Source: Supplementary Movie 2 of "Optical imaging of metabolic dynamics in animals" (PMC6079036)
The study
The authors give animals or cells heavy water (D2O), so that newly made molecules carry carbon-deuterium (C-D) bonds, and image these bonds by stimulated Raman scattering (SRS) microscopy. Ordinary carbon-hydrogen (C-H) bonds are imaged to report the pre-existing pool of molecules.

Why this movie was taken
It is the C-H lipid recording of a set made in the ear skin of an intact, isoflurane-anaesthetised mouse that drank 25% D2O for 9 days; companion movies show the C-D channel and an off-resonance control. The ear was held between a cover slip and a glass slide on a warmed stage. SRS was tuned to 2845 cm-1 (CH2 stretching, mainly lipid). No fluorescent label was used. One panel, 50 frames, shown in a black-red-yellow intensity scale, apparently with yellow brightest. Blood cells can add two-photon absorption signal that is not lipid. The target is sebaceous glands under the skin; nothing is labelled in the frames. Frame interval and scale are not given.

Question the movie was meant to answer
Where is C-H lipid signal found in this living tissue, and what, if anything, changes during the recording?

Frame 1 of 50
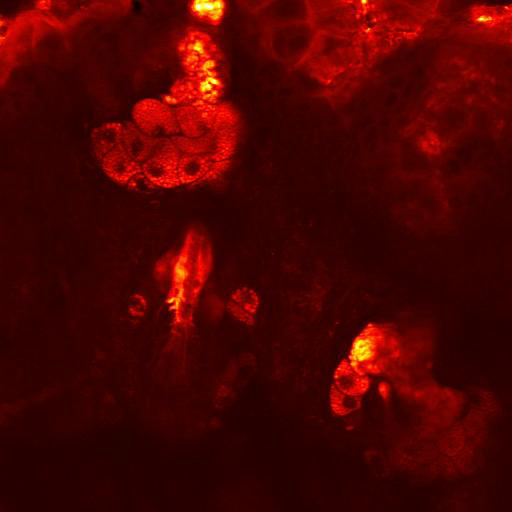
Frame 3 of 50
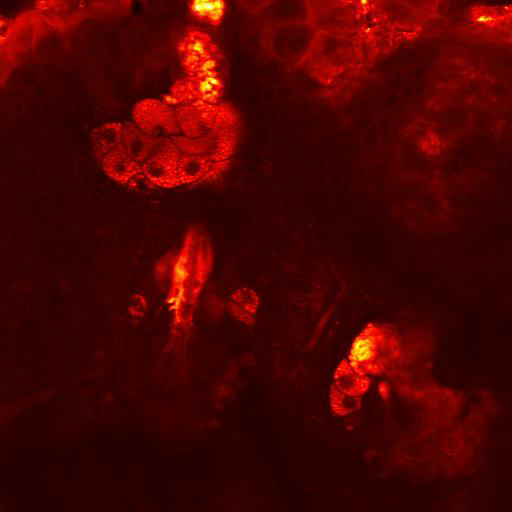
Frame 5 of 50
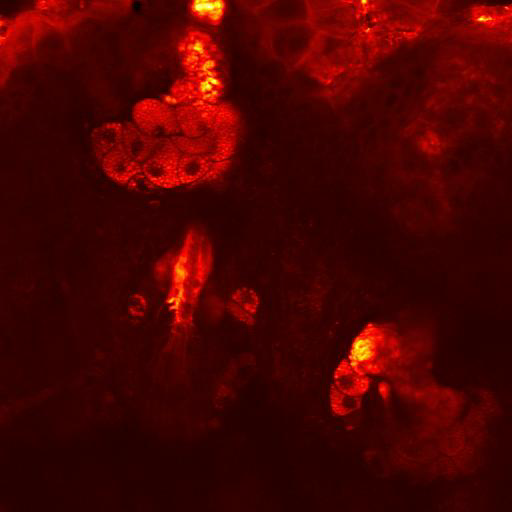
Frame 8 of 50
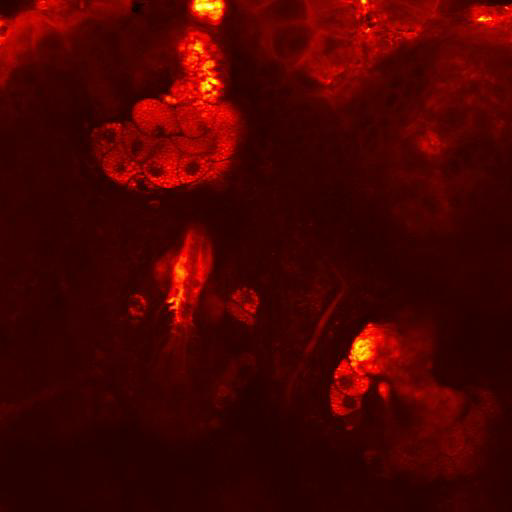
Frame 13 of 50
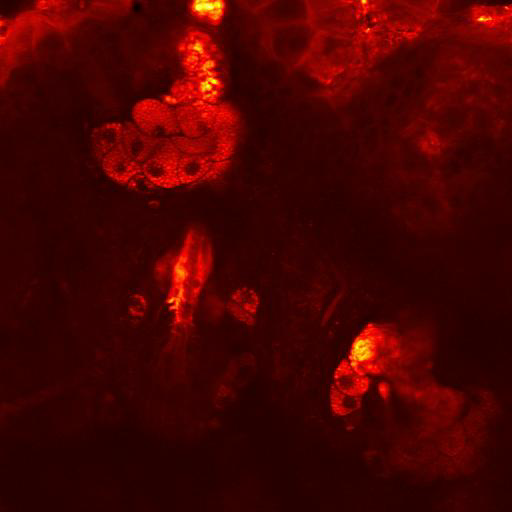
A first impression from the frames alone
A pale crescent turns into a compact, intense body in place. A faint arched profile brightens slowly to frame 20, jumps in signal from about frame 21, and by 23-29 is a small, nearly round spot, while the sebocytes just above keep their nuclei and droplets. Shape and signal change together, so this is more than something already present getting brighter. Candidates are a red-cell clump packing or lodging at a vessel bend, a white cell rounding up, a droplet coming into focus, or absorbing material made by repeated laser scanning of blood. The last option is not considered in the notes and would make the event a response to imaging. Identity and cause are inference.

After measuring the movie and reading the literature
Blood turning into bright dots during laser imaging
In a live mouse ear, a faint crescent on a small blood vessel slowly brightened into an intense dot that later shifted and faded, and two companion movies of the same spot show blood turning into brighter, lasting dots and a plug, probably because the imaging laser altered it, although that cause was not tested.

The cause was not tested: these files hold no power series, dark interval, unscanned vessel or depth stack, and no off-resonance frame was taken during the Movie 2 event. What follows is one event, two companion movies and one animal.

Red blood cells normally appear here as fleeting streaks, because haemoglobin absorbs two photons whether or not the lasers are tuned to a chemical bond. In Movie 2 a faint crescent on a vessel brightens smoothly for twenty frames, then accelerates into a small dot. Peak signal rises from 46 to 400 and integrated signal from 1163 to 9157, so the section gains signal rather than merely compacting. The gland drifts by no more than 0.1 pixel. But the first reader stopped early: from frame 29 the dot moves about nine pixels and fades to about a quarter, so it is neither fixed nor lasting.

The companions share the field within two pixels, and the dot's track lies on a vessel carrying blood. In Movie 1, two bright bodies form beside the gland, one from a dim profile that stays put for five frames; both are present when Movie 3 begins. In Movie 3, without resonance, four new bright areas form; the largest starts as separate points in a banded blood column and merges into a plug, and downstream signal falls to a floor. All six are bright off-resonance, so none needs lipid signal.

Several results go against a simple laser account. The Movie 2 dot is slower, moves and fades, unlike the six. Other scanned vessels, including a loop and the right-hand vessel, kept changing; the plugged vessel had passed all of Movie 1 unharmed; and a static star-shaped object never converted. Stalling first is attractive, but correlation in the vessel did not rise before conversion, and downstream signal partly recovered at frame 5.

I still favour laser-altered blood, at about 0.85 for the companions and 0.65 for this dot. A natural plug, or an object moving through focus, remains possible for Movie 2.

The passages I read mention only flowing blood and use rapid change to tell blood from Raman signal, yet Fig. 1d shows an unmarked white body. Nearest is PMC4208781, bright scan-induced photodamage in coherent Raman imaging. What remains new is narrow: static bright bodies on vessels, and one plug, in one SRS field. It is a warning that a static bright spot near a vessel need not be lipid.

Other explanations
1. Natural clot, plug or lodged cell that later moves on, with no laser effect (about 0.15 for Movie 2). For: on the vessel, moves along it, most scanned vessels stay normal, downstream signal dips before the bright points in Movie 3. Against: points in Movie 3 become near-maximal within 2-3 frames at several separate places, which packing alone would not give; the packed column in frames 1-5 is much dimmer.
2. Droplet or other object moving through focus (about 0.14 for Movie 2). For: smooth rise, shape change, later shift and fade; no z-stack. Against: gland in-plane drift <=0.1 px, neighbouring cells steady during the event, location on a blood vessel. Not excluded.
3. White cell rounding up (about 0.05). For: small and moving. Against: needs an about 8-fold gain in a lipid-poor cell.
4. Compression or display artefact (about 0.01). Blocks surround the dot in frames 30-37, but a smooth 50-frame trajectory is not a codec product.

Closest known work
NEAREST: PMC4208781 (opened, passages). Same: repeated near-infrared picosecond scanning in label-free coherent Raman imaging gives cumulative, localised bright signal as a sign of photodamage, including in vivo mouse cortex; it also cites earlier irradiation-induced increases in blood cells. Differs: two-photon fluorescence of tissue spots; blood keeps flowing until the final phase of its in vivo video.
PMC5028878 (opened, passages): overheated haemoglobin clusters in sickled red cells form nanobubbles that amplify laser signals. Differs: 532 nm pulses, transient, not normal cells at those fluences, no plug.
PMC8913696 (opened, passages): haemoglobin absorption with SRS in live mouse, stalled capillaries seen. Differs: no conversion to bright bodies in the passages returned.
PMC5430894 (opened, passages): haemoglobin two-photon fluorescence in skin capillaries. Differs: no conversion event in the passages returned.
PMC6079036 is the source (opened).
LEFT AS NEW: only that, in this one field, static bright bodies without resonance form on vessels during SRS recording, and one plug forms with loss of downstream signal. Searches 19-22, 28-30 and 33-35 found no paper with this sequence, but match only titles and abstracts. That intense light can damage or coagulate blood is established knowledge.

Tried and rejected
Compaction within the section alone: rejected, integrated signal rises about 8-fold; movement of material into the section is not excluded. In-plane drift, duplicate frames and display saturation: rejected. Codec blocks: present, secondary. Flow next to the Movie 2 dot: flicker 0.66-1.39 against controls 0.75-1.08, so stalled and merely invisible blood cannot be told apart. Stall before conversion in Movie 3: correlation test did not support it. Recording order: 1 before 3 is strong (both Movie 1 bodies present at the start of Movie 3); Movie 2 first is inference from the absence of those bodies. If Movie 2 was first, its dot had gone or left the plane by Movie 1. For the Movie 3 body near (24,350), which appears by frame 26, I did not check for a precursor. C. elegans off-resonance shows no growing bodies, but has no blood. Frame interval: 3.3 s per frame is plausible from Fig. 1d, not proven. Several searches returned only off-topic papers.

